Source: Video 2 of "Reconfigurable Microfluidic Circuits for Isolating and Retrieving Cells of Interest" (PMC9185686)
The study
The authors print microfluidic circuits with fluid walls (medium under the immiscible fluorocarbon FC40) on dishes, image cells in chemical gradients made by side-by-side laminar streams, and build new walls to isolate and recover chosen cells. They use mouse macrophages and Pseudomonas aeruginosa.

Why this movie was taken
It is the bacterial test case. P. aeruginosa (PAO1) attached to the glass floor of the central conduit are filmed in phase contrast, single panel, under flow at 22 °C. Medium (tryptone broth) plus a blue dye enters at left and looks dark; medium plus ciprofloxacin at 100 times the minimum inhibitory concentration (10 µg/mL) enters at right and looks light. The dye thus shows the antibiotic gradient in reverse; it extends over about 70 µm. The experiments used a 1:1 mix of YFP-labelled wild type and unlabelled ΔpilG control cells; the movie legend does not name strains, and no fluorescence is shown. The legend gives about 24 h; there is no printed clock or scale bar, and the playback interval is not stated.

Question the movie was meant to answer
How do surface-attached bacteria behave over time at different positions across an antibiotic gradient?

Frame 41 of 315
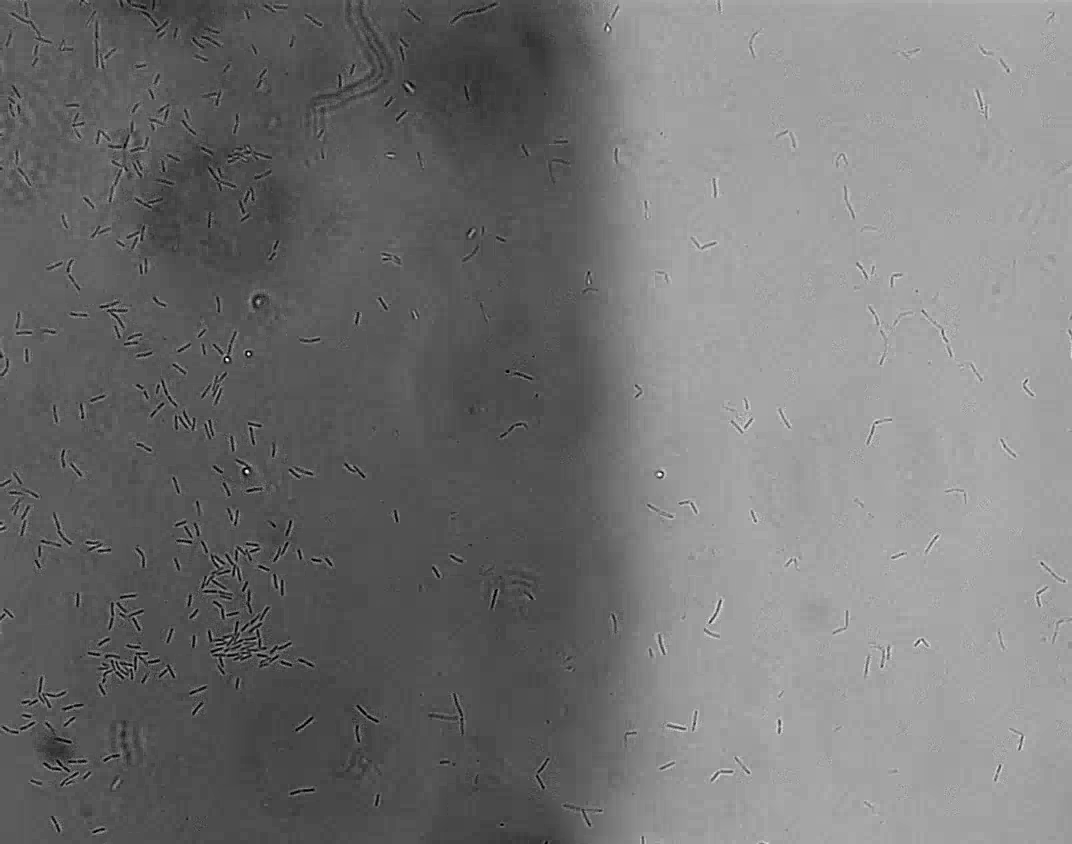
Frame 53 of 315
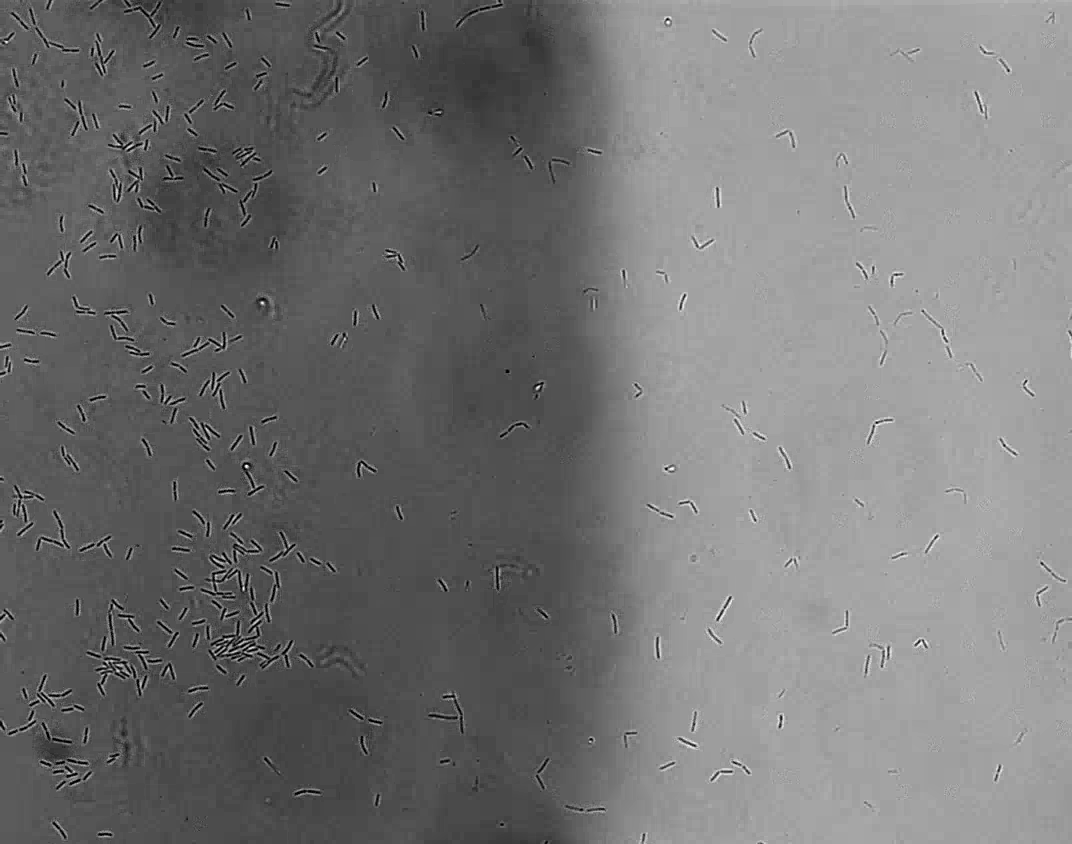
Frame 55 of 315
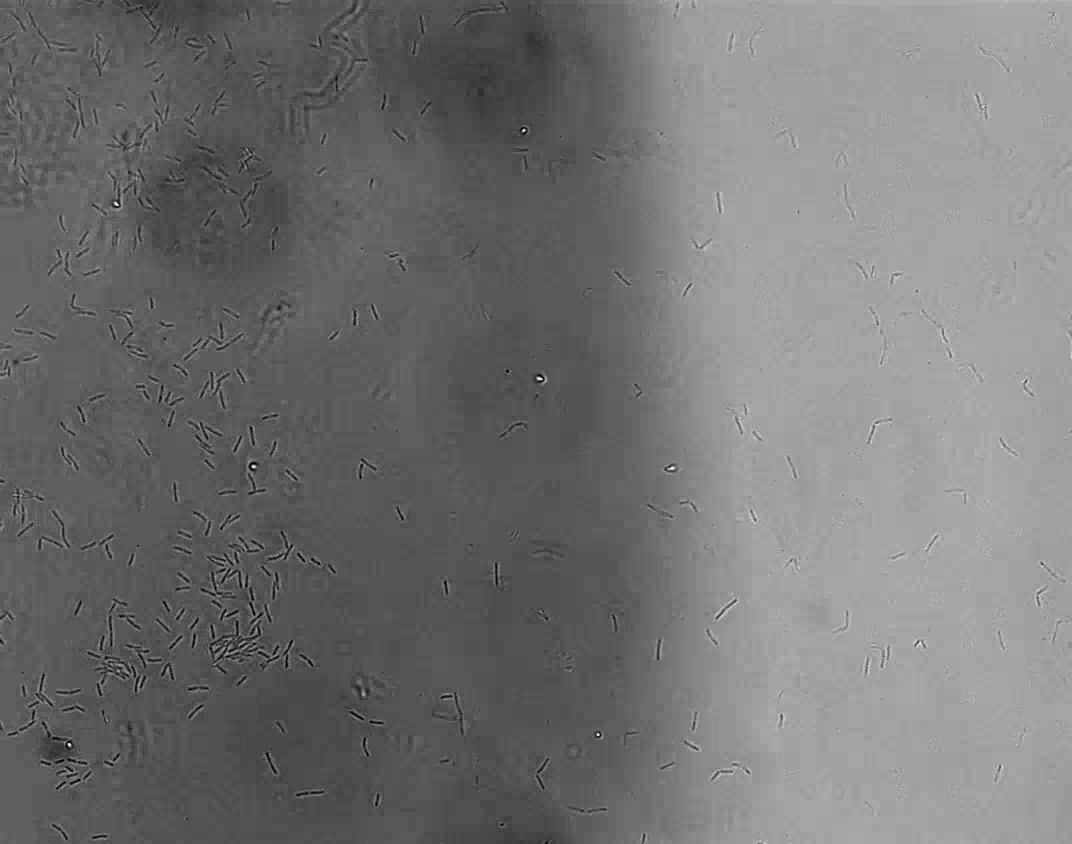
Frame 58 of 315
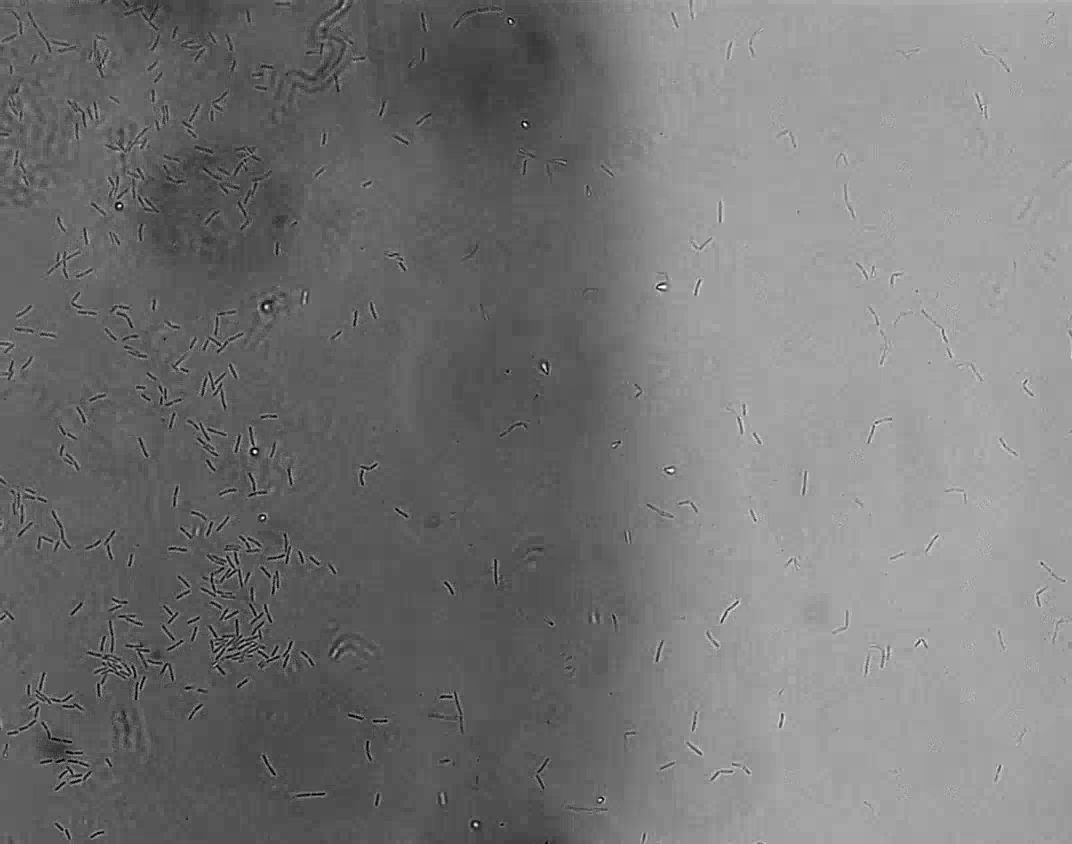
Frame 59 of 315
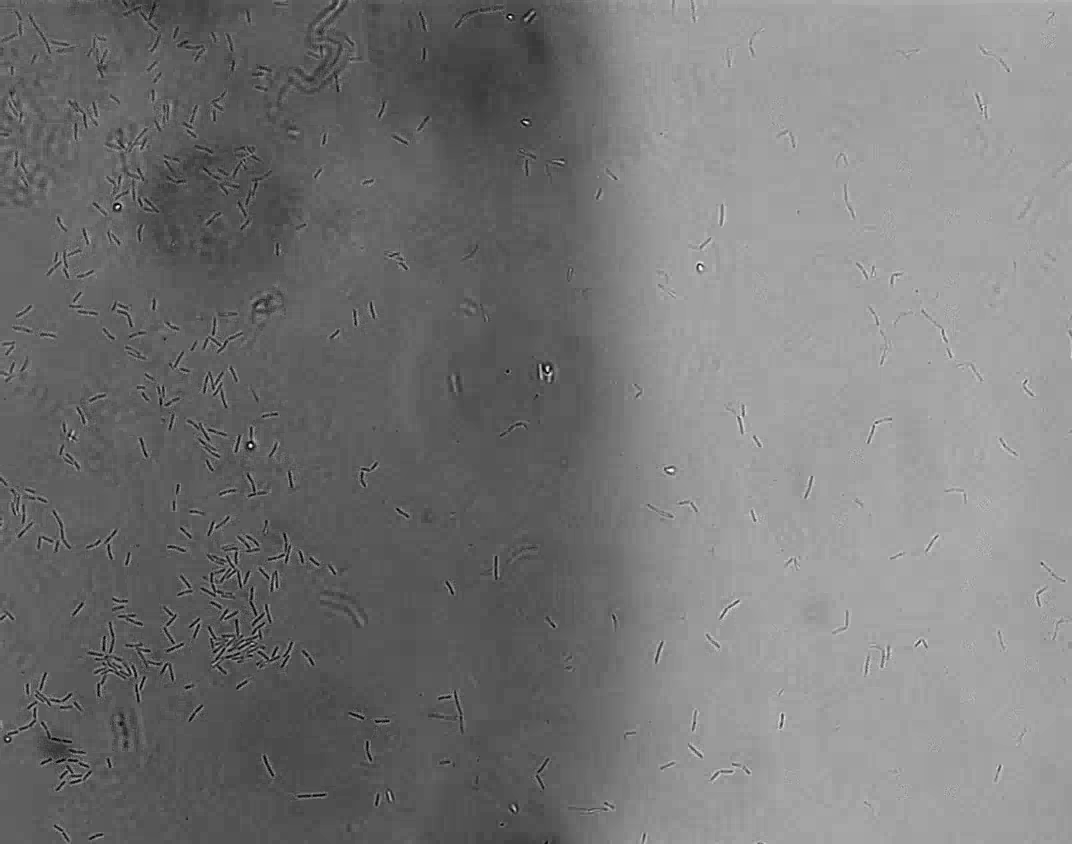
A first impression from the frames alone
A second rim doublet pales between frames 171 and 180, suggesting a long delay between entry and loss of density. Seen: the kinked doublet can be linked from about frame 18, shifts downstream between about frames 75 and 108, and lies as a dark bent doublet around frames 153-171. From frame 180 a faint body occupies that spot, while short rods a few cell lengths away stay dark; the faint body is still there around frame 233. Inference: if it is the same doublet, density is lost about 12 h after it was first seen in the drug rim (even spacing assumed). With the swinging rod, that makes two migrants paling many hours after entry, long after fluoroquinolones would normally have acted on gyrase. The delay could reflect slow envelope failure, prophage or pyocin-linked lysis, or simple leakage; two cells cannot decide.

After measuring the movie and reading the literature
Drug-exposed bacterium balloons, then bursts hours after arriving
A bacterium that crawled into the antibiotic stayed dark for about half the film, then one half swelled into a ball and by the next frame the whole pair was pale, which looks like the known 'explosive lysis' of this species, seen here with a ball in one cell only.

What cannot be settled comes first: this movie has no reporter, mutant or clock, and the survey of paling times that the 'long delay' needs could not be made reliable. What remains is one well-seen cell.

That cell is real and its loss of density is faster than still frames suggested. The rod arrives from the upper left at frames 13-16, stays distinct from a resident companion in every frame to 45, and is linked frame by frame from 42 to 171. It kinks, moves downstream around frames 90-108 and settles as a bent doublet. At frame 171 both halves are dark. At 172 the right half is a ball; at 173 both halves are pale. The right half loses 95% of its darkness, the left about half, while neighbours are unchanged. The ball covers 19 pixels, against a median of 9 and a 95th percentile of 13 among 151 compact bodies on the drug side; of ten look-alikes only this one goes from rod to ball to ghost. The ghost later turns beside a passing rod, so it is a remnant and not an encoder trace.

Ball, burst and ghost are the form of explosive lysis, described in P. aeruginosa, induced by ciprofloxacin and dependent on a pyocin-cluster endolysin. The companion paper reports pyocin expression and frequent explosive lysis in PAO1 migrating up ciprofloxacin gradients. The source paper's text, Figure 4 and Figures S4-S5 say only that migrants die or never divide. Mechanism is inferred here.

Several measurements limit the claim. The one other clear conversion, at frames 204-205, showed no ball. That cell is a resident, in place from at least frame 18, so late loss of density is not special to migrants. The left half of the target did not visibly round. The delay of about 156 frames is 11.9 h with even 24 h spacing, but 2.6 h at the stated acquisition rate. One dye-side rod dividing about every 45 frames favours longer spacing; the modest growth of segmented area, confounded by crowding and detachment, points the other way.

Late lysis does not conflict with early action on gyrase, since lysis follows downstream of damage and migrants are already known to stay motile yet terminal. This is a good single-cell view of known biology, with one delay that is interesting but uncalibrated.

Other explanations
(1) Slow permeability loss or envelope leakage, 0.06. For: left half keeps half its contrast; second event shows no ball. Against: a ball, and 95% loss in the right half within two frames.
(2) Right half stands on end and detaches, left merely pales, 0.04. For: tilting cells are common (9 of 10 look-alikes). Against: 19 px against a 95th percentile of 13; simultaneous permanent paling of the left half; faint remnant of the right half on the old outline.
(3) Dark cell leaves and an older ghost is exposed, about 0.01: left outline unchanged over f171-173.
(4) Focus, exposure or codec artefact, under 0.01 for this event. Focus dips do fake paling elsewhere (f54, f88-90).
(5) Phage burst rather than pyocin endolysin: not separable here. Levofloxacin-treated cultures gave spent medium without enough phage for plaques.

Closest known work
Nearest: PMC9734745 Suicidal chemotaxis in bacteria (passages read). Same group and behaviour; PAO1 migrants in ciprofloxacin stay motile, are terminal, gradually turn on pyocins and often lyse explosively. Differs: reporter strain at 10x MIC with a DNA dye. I found no entry-to-lysis times in the passages read; supplements not opened.
PMC4834629 Explosive cell lysis (passages read): rod, ball, burst; endolysin-dependent, ciprofloxacin-induced, often dividing or long cells. Differs: rapid imaging of interstitial biofilms, no migrant history.
PMC10896071 (passages read): PAO1/PA14 in levofloxacin form spheroplasts and burst over 24 h, not in recA mutants. Differs: non-migrating stationary-phase cells.
PMC8609362, PMC8131026, PMC6682600: search results only.
Left as new: one linked history of about 156 frames between arrival and burst at near-top dose.

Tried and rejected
Corrected from my first draft: the second cell was said to hold its spot only from f161-171; that was a tracker failure at the focus dip f163. It was there from at least f18.
Broad dark-to-pale scan: 277 merged hits; the 34 viewed were focus dips or moving cells. Stricter scan f159-303: 40 hits, 2 clear lysis ghosts by eye (target and x848,y201), the rest motion, focus or ambiguous; x838,y663 near f265 partly fades and was left unscored. Compact-body scan: 1 of 10 look-alikes real. My earlier stricter compact-body scan returned one body only because its size cut removed smaller end-on cells.
Growth of segmented area as a clock: 1.9-fold on the left in f168-315; confounded by detachment and crowding. Taken alone as one doubling it would favour a shorter interval per frame, so it speaks against the 24 h spacing.
The 'swinging rod' named by the first reader was not re-examined. Checks failed or returned nothing.

